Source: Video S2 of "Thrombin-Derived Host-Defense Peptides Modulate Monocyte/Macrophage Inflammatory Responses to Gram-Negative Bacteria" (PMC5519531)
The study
The authors test how GKY25, a 25-amino-acid peptide from the C-terminal end of human thrombin, affects the interaction of monocytes and macrophages with Gram-negative bacteria.

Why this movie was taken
It is live confocal imaging of cultured RAW 264.7 cells (mouse macrophage-like line), given pHrodo Green E. coli BioParticles (50 µg/ml) and 2 µM TAMRA-labelled GKY25 at the same time, in serum-free medium at 37°C and 5% CO2. Green is the BioParticles (excited at 488 nm; pHrodo dyes are generally brighter in acidic surroundings). Red is the labelled peptide (561 nm). Yellow or orange is where green and red overlap in the display. The grey image of the cell is probably transmitted light; the paper does not say. Single panel: a 3D projection shown as a tilted slab inside a box outline. In the experiment, images were recorded every 3 min for 2 h with a 60× lens, starting immediately; the part of this period shown here is not stated. No clock or scale bar is visible in the frames supplied.

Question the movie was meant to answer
Where are the peptide and the bacterial particles relative to each other and to the cell, and does this change over time?

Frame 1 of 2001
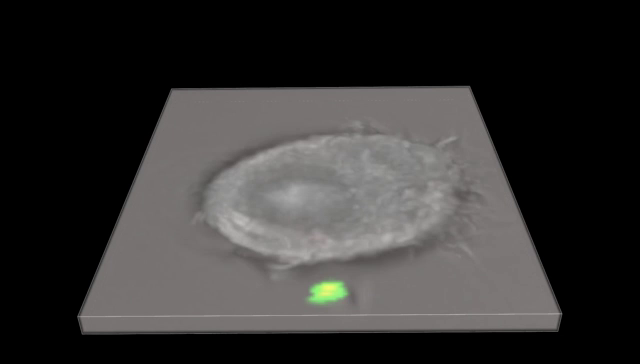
A RAW 264.7 macrophage lies spread on its substrate beside a particle of killed E. coli, which it has not yet taken up. Macrophages normally probe their surroundings with actin-based protrusions, bind bacteria through surface receptors, and enclose them in a phagosome that proton pumps then acidify. Without serum there is little complement or antibody to coat the particle, so binding probably relies on receptors that recognise the bacterial surface directly, such as scavenger receptors. GKY25 is a cationic, amphipathic peptide known from other work to bind LPS, the main outer-membrane lipid of Gram-negative bacteria. The experiment asks whether peptide and bacteria stay together as they meet the cell, or part ways.

The cell is polarised in its protrusions: fine filopodia or retraction fibres fringe one end, while the smooth oval region toward the other is probably the nucleus. The particle sits just beyond the cell margin, and TAMRA-GKY25 already overlaps pHrodo at its centre, so peptide appears to associate with bacteria before uptake, probably through LPS, although the overlap at this resolution does not prove binding. No comparably strong peptide signal marks the cell. Because pHrodo is visible outside the cell, its signal alone cannot be read as phagosomal acidification.

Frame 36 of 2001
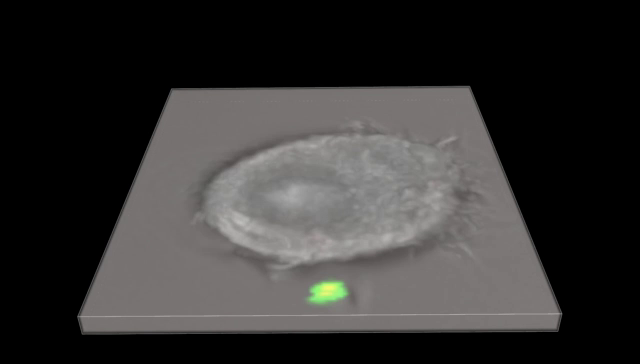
The macrophage and the bacterial particle show no visible change. The particle still sits just outside the cell margin with TAMRA-GKY25 overlapping pHrodo at its centre, and the filopodia or retraction fibres keep their exact positions.

This stillness probably says little about the cell. Living filopodia usually extend, bend or retract within a minute or so, so such an exact match suggests that both frames show the same recorded time point. If the movie spans the full 2 h, 2001 frames would have to be filled from about 41 recordings, each held for roughly 50 frames. The lack of contact or engulfment so far is therefore not evidence that the macrophage ignores the particle, and the steady overlap does not yet show that the peptide stays bound over time.

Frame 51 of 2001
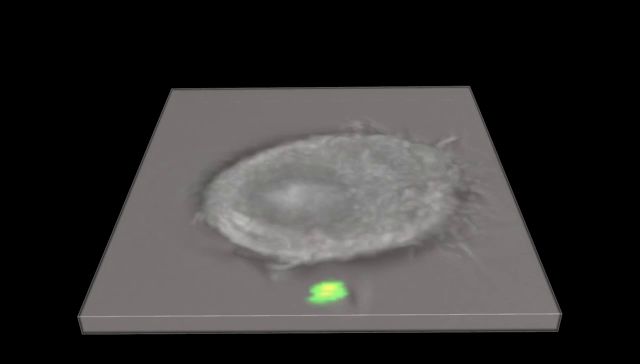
The macrophage and the bacterial particle show no visible change up to the end of this first hold. Even the fine filopodia or retraction fibres at the cell's fringed end keep the same lengths and angles, and TAMRA-GKY25 still overlaps pHrodo at the centre of the particle, which remains just outside the cell margin.

Three minutes of real time would normally be enough for a live macrophage to remodel such protrusions, so this is almost certainly still the first recorded time point. An unchanged picture this close to frame 50 is what a hold of 50 frames per recording would give, so the earlier estimate stands. The frames so far amount to a single snapshot: they show peptide and bacteria together outside the cell, but cannot yet say whether that association lasts or whether the macrophage is responding to the particle.

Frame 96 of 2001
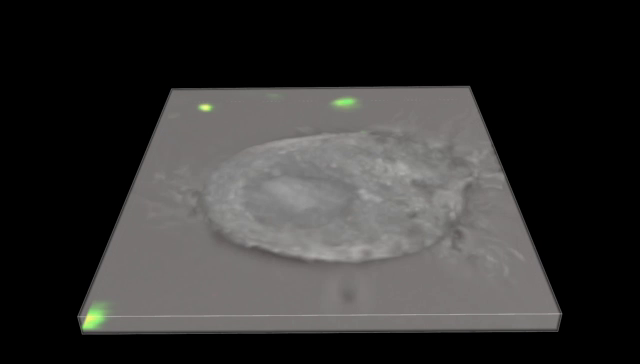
The macrophage has remodelled its edge, and the nearby particle has gone without any sign of uptake. Fine protrusions now fan out from both ends of the cell, the fold that faced the particle has gone, and the fringed end reaches further out. Actin-driven extension probably produced this, although thin fibres left by a retracting edge could look similar.

No distinct pHrodo spot lies inside the cell, and acidification should brighten an engulfed particle rather than hide it. The original particle therefore probably drifted off, perhaps to the nearest corner of the imaged volume, while others settled or drifted in beyond the cell's far side. TAMRA-GKY25 overlaps two particles clearly but the elongated one only weakly, so peptide loading seems uneven among particles.

All this appears in one step, after which the scene holds still. That supports roughly 50 frames per recording and makes this probably the second time point, about 3 min in.

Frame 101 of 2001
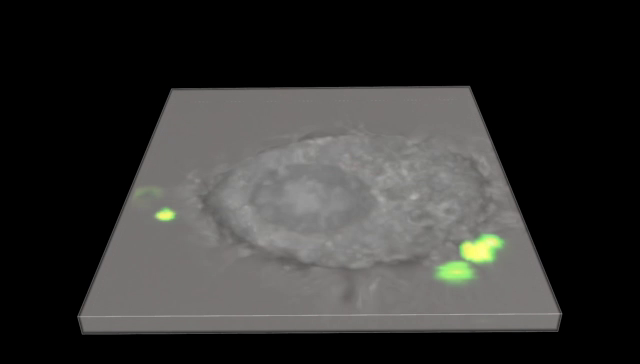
A clump of bacterial particles has arrived at the edge of the macrophage's fringed end, close enough for the cell to touch and perhaps capture them. Its flank shows no phagocytic cup or engulfment, so this is proximity rather than proven binding. The free particles seen earlier are no longer where they were, which fits drifting, unattached bacteria.

TAMRA-GKY25 overlaps pHrodo across most of the clump, but only along a thin core of the particle next to it, strengthening the case for uneven peptide loading. The clump probably came from the particle stock rather than being made by the peptide. GKY25 killed E. coli without aggregating it in other work (PMC7076200), and another recording from this study shows large clumps at its very first time point. Those were live bacteria, so a peptide effect on killed particles is not excluded.

The macrophage has also drawn in or lost many long fibres at both ends, while faint new ones fringe its side. The smooth oval is now more sharply outlined, supporting its identity as the nucleus. This is probably the third recording, about 6 min in.

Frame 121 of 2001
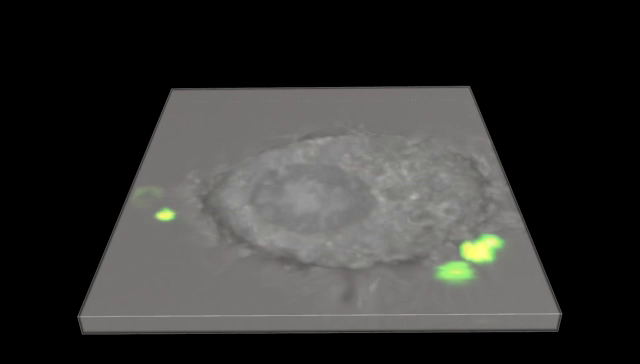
The macrophage and the bacteria show no visible change. The clump still rests at the edge of the fringed end with no cup forming around it, and every fibre and granule of the cell keeps its place, so this is probably still the third recording and says nothing about whether the clump is firmly held.

Off the opposite, nuclear end, TAMRA-GKY25 overlaps most of one compact particle, while the faint pHrodo arc beside it shows no clear peptide. That arc may be a bacterium drifting during the scan or lying near the limit of the imaged depth, where a weaker peptide signal could be missed. The same caution applies to the thin peptide core in the particle beside the clump, so the earlier case for uneven peptide loading is weaker than I suggested. The macrophage itself still shows no distinct internal spot of either label, so there is no evidence of uptake yet.

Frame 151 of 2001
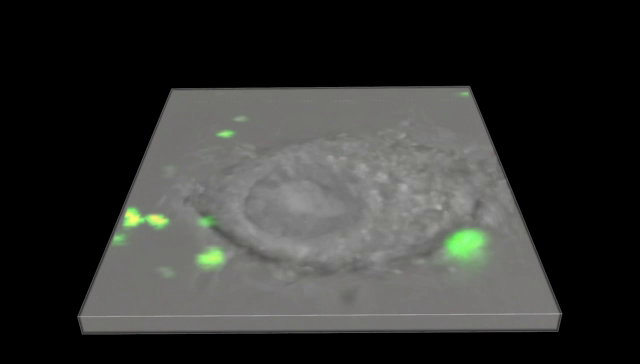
More bacteria are reaching the macrophage, but none is clearly inside it yet. At the nuclear end, one particle now overlaps the cell margin and another lies just off it, the first contacts there. Overlap in this tilted view could still mean a particle resting above or below the edge.

At the fringed end, a large rounded pHrodo body replaces the peptide-rich clump, and TAMRA-GKY25 on it barely exceeds background. The clump may have drifted off and another aggregate arrived, since the other free particles have also been replaced. It may instead have stayed and lost peptide, which one step cannot exclude. A brighter pHrodo signal hiding the peptide is unlikely, because the earlier clump was as bright in pHrodo and still showed its peptide clearly. No cup encloses the body, so its strong pHrodo signal is not evidence of acidification.

Free particles off the nuclear end still carry plenty of peptide, so loading does vary among bacteria, although blur may exaggerate this. The granular cytoplasm and cell edge have also rearranged, making this probably the fourth recording, about 9 min in.

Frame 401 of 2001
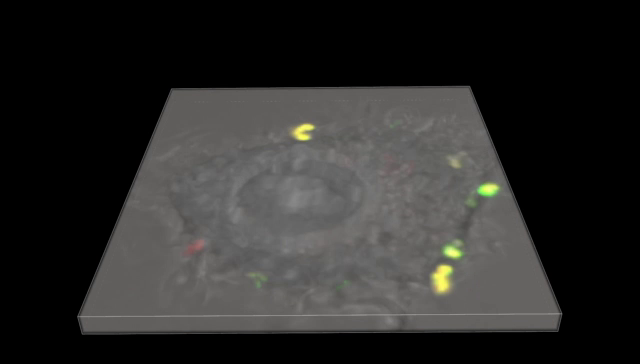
The macrophage is spreading, and bacteria now reach it with more peptide on them. Its outline has widened and flattened since about 15 min. Over the same period, peptide signal across the particles rose from well under that of pHrodo to nearly equal it, as gradual loading of LPS-rich surfaces would produce. The rise began before the grey image dimmed at about 18 min, so display scaling is not its only cause.

The cell also carries TAMRA-GKY25 apart from bacteria. A patch without pHrodo near its nuclear-end margin was clear at about 18 min, nearly vanished in the next recording and is now back, while fainter peptide patches lie among the granules beside the nucleus. Labelled GKY25 binds mouse and human monocytes in other work (PMC3521733), so the cell is probably binding peptide and taking it up by endocytosis or macropinocytosis, although peptide shed from bacteria could look similar.

Bacteria gather along the edge. The peptide-poor body at the fringed end persisted for two recordings, then gave way to peptide-rich clumps at nearly the same spot, so that site may hold bacteria, though exchange of drifting particles remains possible. Small, weak pHrodo patches near the cell's side may be early uptake, but nothing shows engulfment. This is roughly 24 min.

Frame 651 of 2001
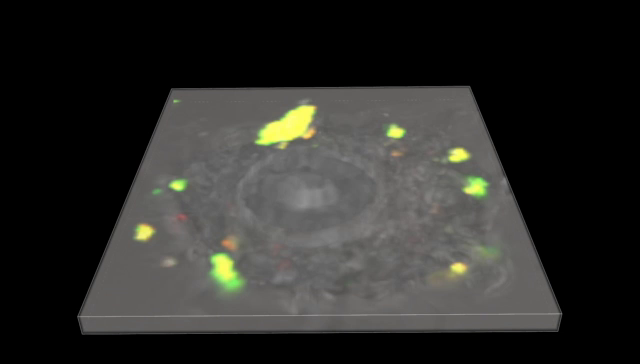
The macrophage is now probably holding bacteria at its edge rather than merely meeting drifting ones. A large, peptide-rich aggregate reached the flank beside the nucleus at about 30 min and stayed through the following recordings, while the chain at the fringed end kept roughly its positions before thinning. Without serum, such holding would probably rely on scavenger or LPS receptors. The aggregate appeared within one recording, too fast for growth even of living bacteria, so it probably drifted in already clumped. GKY25 is not an obvious cause of the clumping, since it did not aggregate live E. coli in other work (PMC7076200); without a peptide-free control, this movie cannot settle it.

Several small spots within the cell's outline now carry both labels, with TAMRA-GKY25 dominating. They may be vesicles holding peptide with bacterial fragments, the best sign of uptake so far, though surface debris could look the same in projection. The peptide-only patch near the nuclear-end margin has shrunk. Most bacteria remain peripheral, without visible cups, at about 36 min.

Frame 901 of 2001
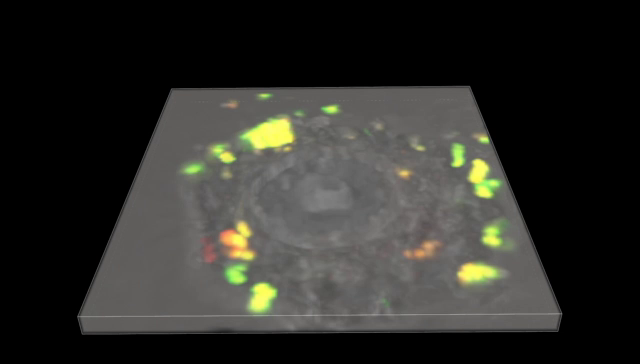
The macrophage is probably now internalising bacteria together with peptide. Inside its outline at the nuclear end, a small patch mostly of TAMRA-GKY25 gained pHrodo-bearing pieces and grew into a lasting cluster from about 42 min. A second cluster appeared at about 48 min on the far side of the nucleus, among the granules, and has since dimmed. Such clusters could form as phagosomes or macropinosomes move inward and merge, though bacteria lying on top of the cell could look similar in projection.

These clusters carry more peptide relative to pHrodo than the bacteria along the margin. Acidification alone should shift the balance the other way, so the cell is probably concentrating peptide there, perhaps from separate endocytosis, or pHrodo is weakened by digestion or by nearby TAMRA, or the compartments are not yet strongly acidic. The peptide-only patch near the nuclear-end margin fades and returns.

The large aggregate has now stayed on the flank for about 24 min, becoming shorter and blockier, which strengthens the case that it is held; no cup encloses it. This is roughly 54 min.

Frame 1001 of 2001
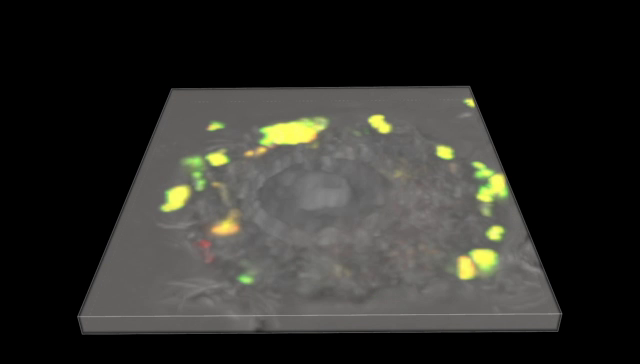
The macrophage is probably consolidating its internal cargo at the nuclear end while dispersing it on the other side of the nucleus. Over two recordings, the lobed cluster near the nuclear-end margin condensed to one compact body with a faint tail toward the nucleus, less than half its former area. Its balance of TAMRA-GKY25 to pHrodo stayed nearly the same, so this looks like pieces packing together, fusing or leaving rather than like acid brightening of pHrodo. The peptide-only patch beside it remains separate.

On the far side, two compact deposits gave way to a weak, granular peptide haze. Splitting into small vesicles or digestion could explain this, but so could movement out of the imaged depth.

The held aggregate has stretched along the flank, and small peptide-rich pieces have appeared on its cell-facing side. They may be fragments being internalised, though no cup is visible. Most bacteria still ring the cell, and new long fibres at its near edge show continued remodelling, at roughly 60 min.

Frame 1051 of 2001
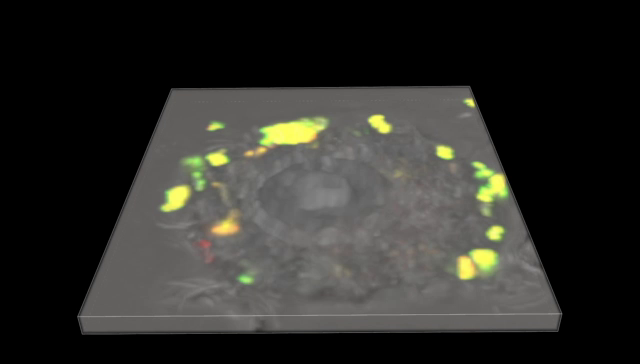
The macrophage, its bacteria and the peptide show no visible change. The compact body near the nuclear-end margin keeps its shape, its faint tail and its balance of TAMRA-GKY25 to pHrodo, and the peptide-only patch beside it is equally still. Even the weak peptide haze among the granules on the far side of the nucleus and the fine fibres at the cell's near edge match exactly.

Living cytoplasm would shift its granules within seconds, so this is almost certainly the same recorded time point, still roughly 60 min in. It therefore adds no evidence that the internal cargo has stabilised, that the peptide stays with the bacteria, or that the flank aggregate is firmly held. Whether the nuclear-end cargo is really condensing, as fusion would predict, or ever brightens in pHrodo as acidification would predict, must wait for the next recording.

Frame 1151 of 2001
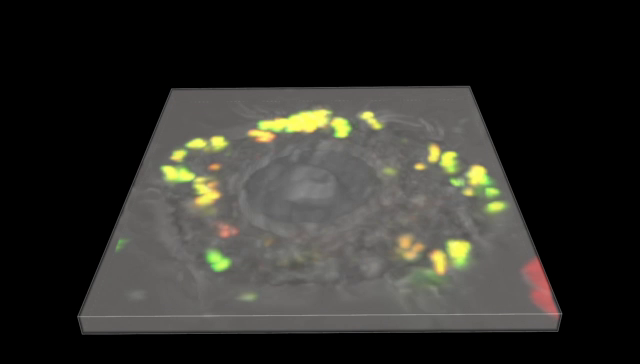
The macrophage is probably building up mixed peptide and bacterial cargo and breaking it up again, rather than condensing it steadily. At the nuclear end, the compact body gave way to several smaller pieces in about one recording, so the consolidation I proposed earlier has not continued. Toward the fringed end, a deposit rich in TAMRA-GKY25 grew over two recordings, then resolved into at least three spots. Endosomes and phagosomes exchanging contents and dividing could do this, though separate vesicles moving through the imaged depth could look similar.

The peptide-dominated patch near the nuclear-end margin disappeared for one recording, then returned brighter and closer to the nucleus. That fits inward transport, but it may be a different vesicle.

More pieces bearing both labels now line the cell, and the flank aggregate has thinned, with peptide-rich fragments on its inner side; uptake remains likely but no cup is visible. A large peptide-positive, pHrodo-negative body has appeared outside the cell, perhaps a peptide aggregate or a damaged neighbouring cell. This is roughly 69 min.

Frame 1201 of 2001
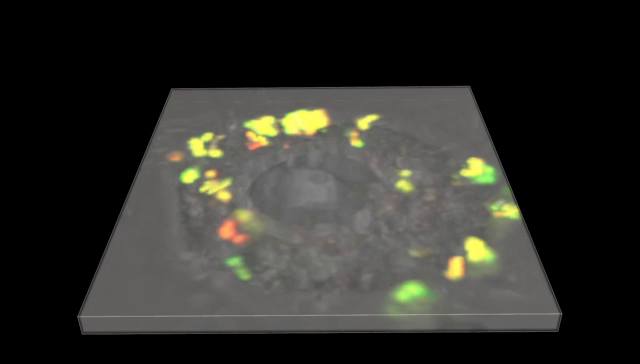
The macrophage is probably still moving mixed cargo between compartments, now with peptide building up beside the nucleus. In one recording, the TAMRA-GKY25-dominated patch at the nuclear end grew brighter and larger, and a diffuse body carrying both labels appeared on its nuclear side. Fusion of peptide-rich endosomes with compartments holding bacteria could do this, but so could neighbouring vesicles entering the imaged depth. Two spots bearing both labels also strengthened beside the nucleus, toward the fringed end, while the nearby peptide-rich deposit faded to a weak smear. Transport or digestion is possible, but the spots cannot be traced from that deposit.

The flank aggregate has separated into two blocks, with peptide-rich pieces still on its cell-facing side, and a pair of bacteria at the fringed end keeps its arrangement, which supports holding. No cup is visible. The large peptide-only body outside the cell has vanished, favouring a drifting aggregate or debris over an attached neighbour. This is roughly 72 min.

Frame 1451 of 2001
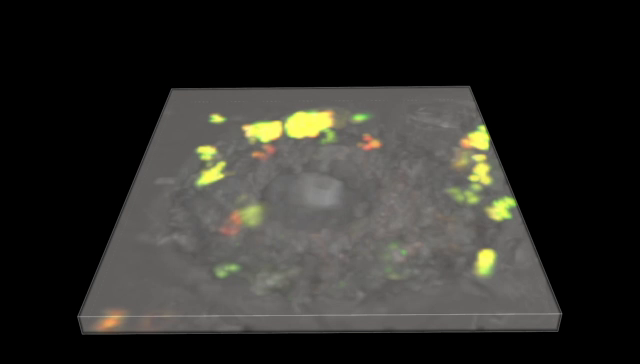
The macrophage is probably sorting peptide and bacteria into partly separate compartments. At the nuclear end, a TAMRA-GKY25-dominated body stayed bright for about four recordings, compacted, then dimmed as the mixed body on its nuclear side strengthened. A pHrodo-dominated patch persisted nearby, as an acidic phagosome whose peptide was degraded or never plentiful might do. The dimming could be content transfer, but deposits along the near side and toward the fringed end faded at the same step while the nucleus blurred, so a focus shift is equally likely.

Beside the nucleus, the mixed spots gathered into a cluster, then a chain of pieces appeared progressively nearer the fringed end. Outward transport is possible, though continuity is uncertain and it argues against purely inward traffic.

The flank aggregate's two blocks rejoined and parted again, so their earlier separation was not steady breakup. The peptide-rich body on its cell-facing side enlarged, then broke into faint pieces. No cup is visible, at roughly 84 min.

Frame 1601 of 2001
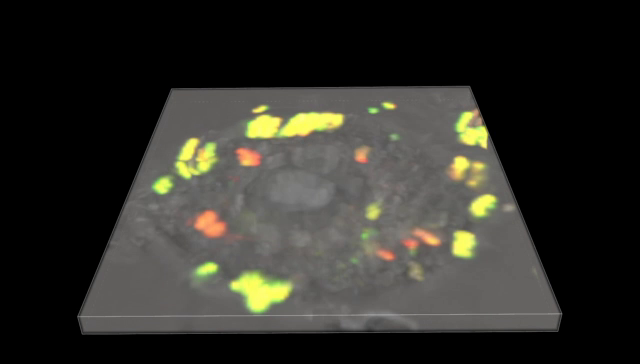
The macrophage is probably keeping peptide-rich cargo inside while bacteria rich in both labels stay at its edge. At the nuclear end, the TAMRA-GKY25-dominated body regained its brightness in one recording and stayed strong, becoming two-lobed, while the mixed body beside it faded to a haze. The earlier dimming was therefore more likely a focus shift than transfer of contents.

A second peptide-rich body grew and compacted between the flank aggregate and the nucleus. Toward the fringed end, pHrodo-dominated pieces weakened while an elongated peptide-rich deposit persisted, then separated into three. Acidification alone should brighten pHrodo, so these bodies may be peptide-loaded endosomes, or phagosomes whose pHrodo is degraded or quenched by dense TAMRA.

A large aggregate reached the near-side margin in one step and has since kept its place and roughly its shape, as the flank aggregate has, so both are probably held. No cup is visible, at roughly 96 min.

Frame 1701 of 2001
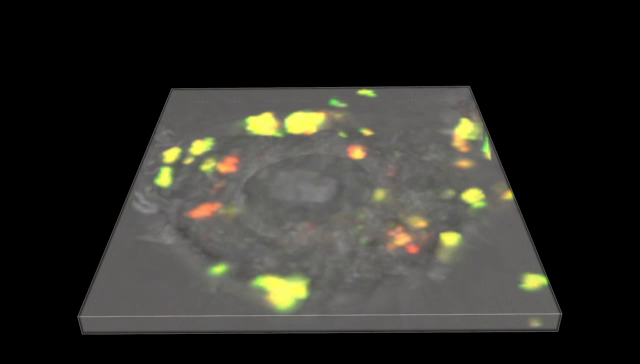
The macrophage's peptide-rich deposits increasingly look like compartments holding bacteria, which weakens my suggestion that they are endosomes loaded with peptide alone. Toward the fringed end, three elongated TAMRA-GKY25-rich pieces gave way in one recording to a rosette of compact bodies with more pHrodo, then to a ragged cluster with one peptide-dominated spot. Phagosomes gathering, acidifying and then exchanging or degrading contents could do this, though tumbling cargo or shifts in imaged depth could too.

At the nuclear end, the two-lobed body came apart, then became a single elongated one with a faint mixed patch on its nuclear side; fusion or loss of one lobe is possible. The peptide-rich body near the flank moved outward, and a bacterial piece from the loosening margin cluster now lies beside it. This may be a meeting of fresh and older cargo, but fusion is not shown.

New folds at the nuclear-end edge suggest active ruffling. The flank and near-side aggregates remain held, without cups, at roughly 102 min.

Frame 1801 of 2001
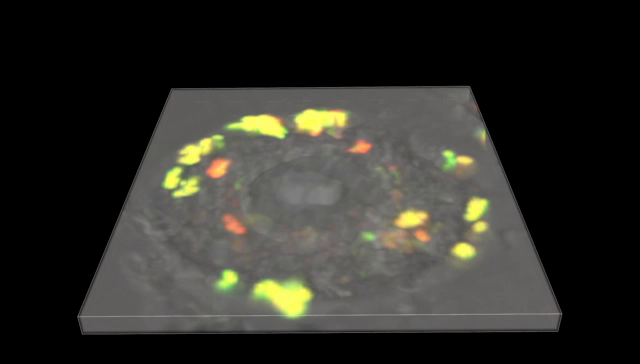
The macrophage is probably redistributing cargo between compartments toward its fringed end. A body carrying both labels brightened and enlarged over two recordings, while the neighbouring peptide-rich cluster first compacted, then faded to a granular haze with one distinct spot. Fusion or content transfer could do this, but no joining is visible, and vesicles shifting in depth could look similar.

At the nuclear end, the TAMRA-GKY25-rich body moved toward the nucleus in one recording while the nucleus held still, then compacted. That fits motor-driven inward transport along microtubules. Near the flank aggregate, a two-label body became peptide-dominated in two steps, so pHrodo can fall relative to peptide even when acidification should raise it; loss of bacterial material is possible, as is quenching by TAMRA.

The encounter suggested earlier between a bacterial piece and the peptide-rich body did not visibly lead to fusion: the body stays peptide-dominated and separate. The folds I read as ruffling have gone. The flank and near-side aggregates change shape but remain held, without cups, at roughly 108 min.

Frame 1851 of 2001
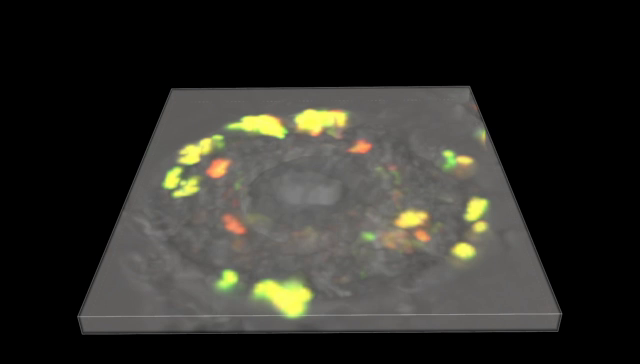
The macrophage, its bacteria and the peptide show no visible change. The TAMRA-GKY25-rich body beside the nucleus keeps its tapered outline and the faint patches around it. The two-label body and granular haze toward the fringed end, and the aggregates along the flank and near side, also match their earlier shapes and brightness.

Vesicles and granules in living cytoplasm would normally shift within seconds, so this is almost certainly the same recorded time point, still roughly 108 min in. The stillness therefore does not show that inward transport has stopped, that the cargo has reached a stable compartment, or that the aggregates are firmly attached. Whether the peptide-rich body stays beside the nucleus, as cargo delivered to late endosomes or lysosomes often does in other cells, must wait for the next recording.

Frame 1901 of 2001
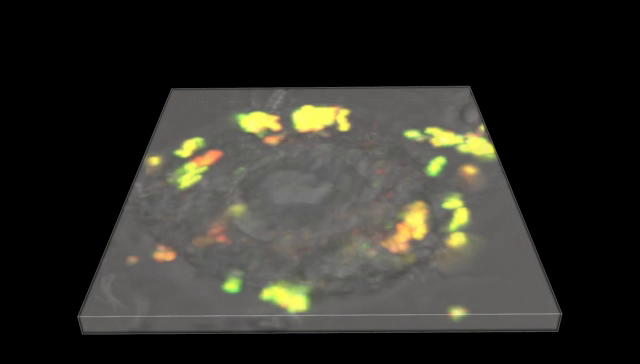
The macrophage is probably still rearranging its peptide and bacterial cargo rather than settling it in a stable compartment. At the nuclear end, the compact TAMRA-GKY25-rich body beside the nucleus did not persist: a two-label spot lay against the nucleus one recording later, then dimmed as diffuse peptide-rich pieces reappeared further out. This weakens my reading of its earlier move as lasting inward delivery.

Toward the fringed end, the cargo dimmed and looked granular, then formed a larger cluster with two-label bodies touching peptide-dominated ones. Phagosomes docking or fusing could do this, but the near-side aggregate dimmed and recovered in place at the same steps, so a depth shift probably contributed.

New aggregates carrying both labels arrived beyond the fringed end, so peptide and bacteria still associate outside the cell. Peptide-dominated pieces just outside the nuclear-end margin may be debris or drifting peptide; expulsion is not shown. The flank and near-side aggregates remain, without cups, at roughly 114 min.

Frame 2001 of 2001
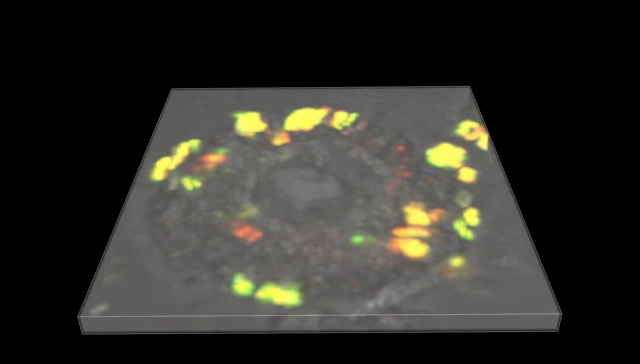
The macrophage is probably still splitting and regrouping its cargo at the end of the movie. Toward the fringed end, the cluster I read as phagosomes docking or fusing loosened over two recordings into separate bodies, so any contact did not become stable fusion. Most still carry both labels, one flattened and rich in TAMRA-GKY25. A pHrodo-dominated spot now lies on their nuclear side, perhaps an acidic phagosome that has lost peptide.

At the nuclear end, diffuse peptide pieces condensed into a compact peptide-dominated body, which then shifted slightly toward the nucleus. Small peptide-only puncta stand out in a short row toward the fringed end and flank, probably endosomes, but their number across the cell has not clearly risen. The peptide-dominated pieces outside the nuclear-end margin vanished in one step, favouring drifting material.

Two-label aggregates still line the flank and near side without cups, and others beyond the fringed end have regrouped. At roughly 120 min, peptide and bacteria still mostly coincide outside the cell, at about equal signal, while within its outline the balance ranges from about four times more peptide signal than pHrodo to half as much.

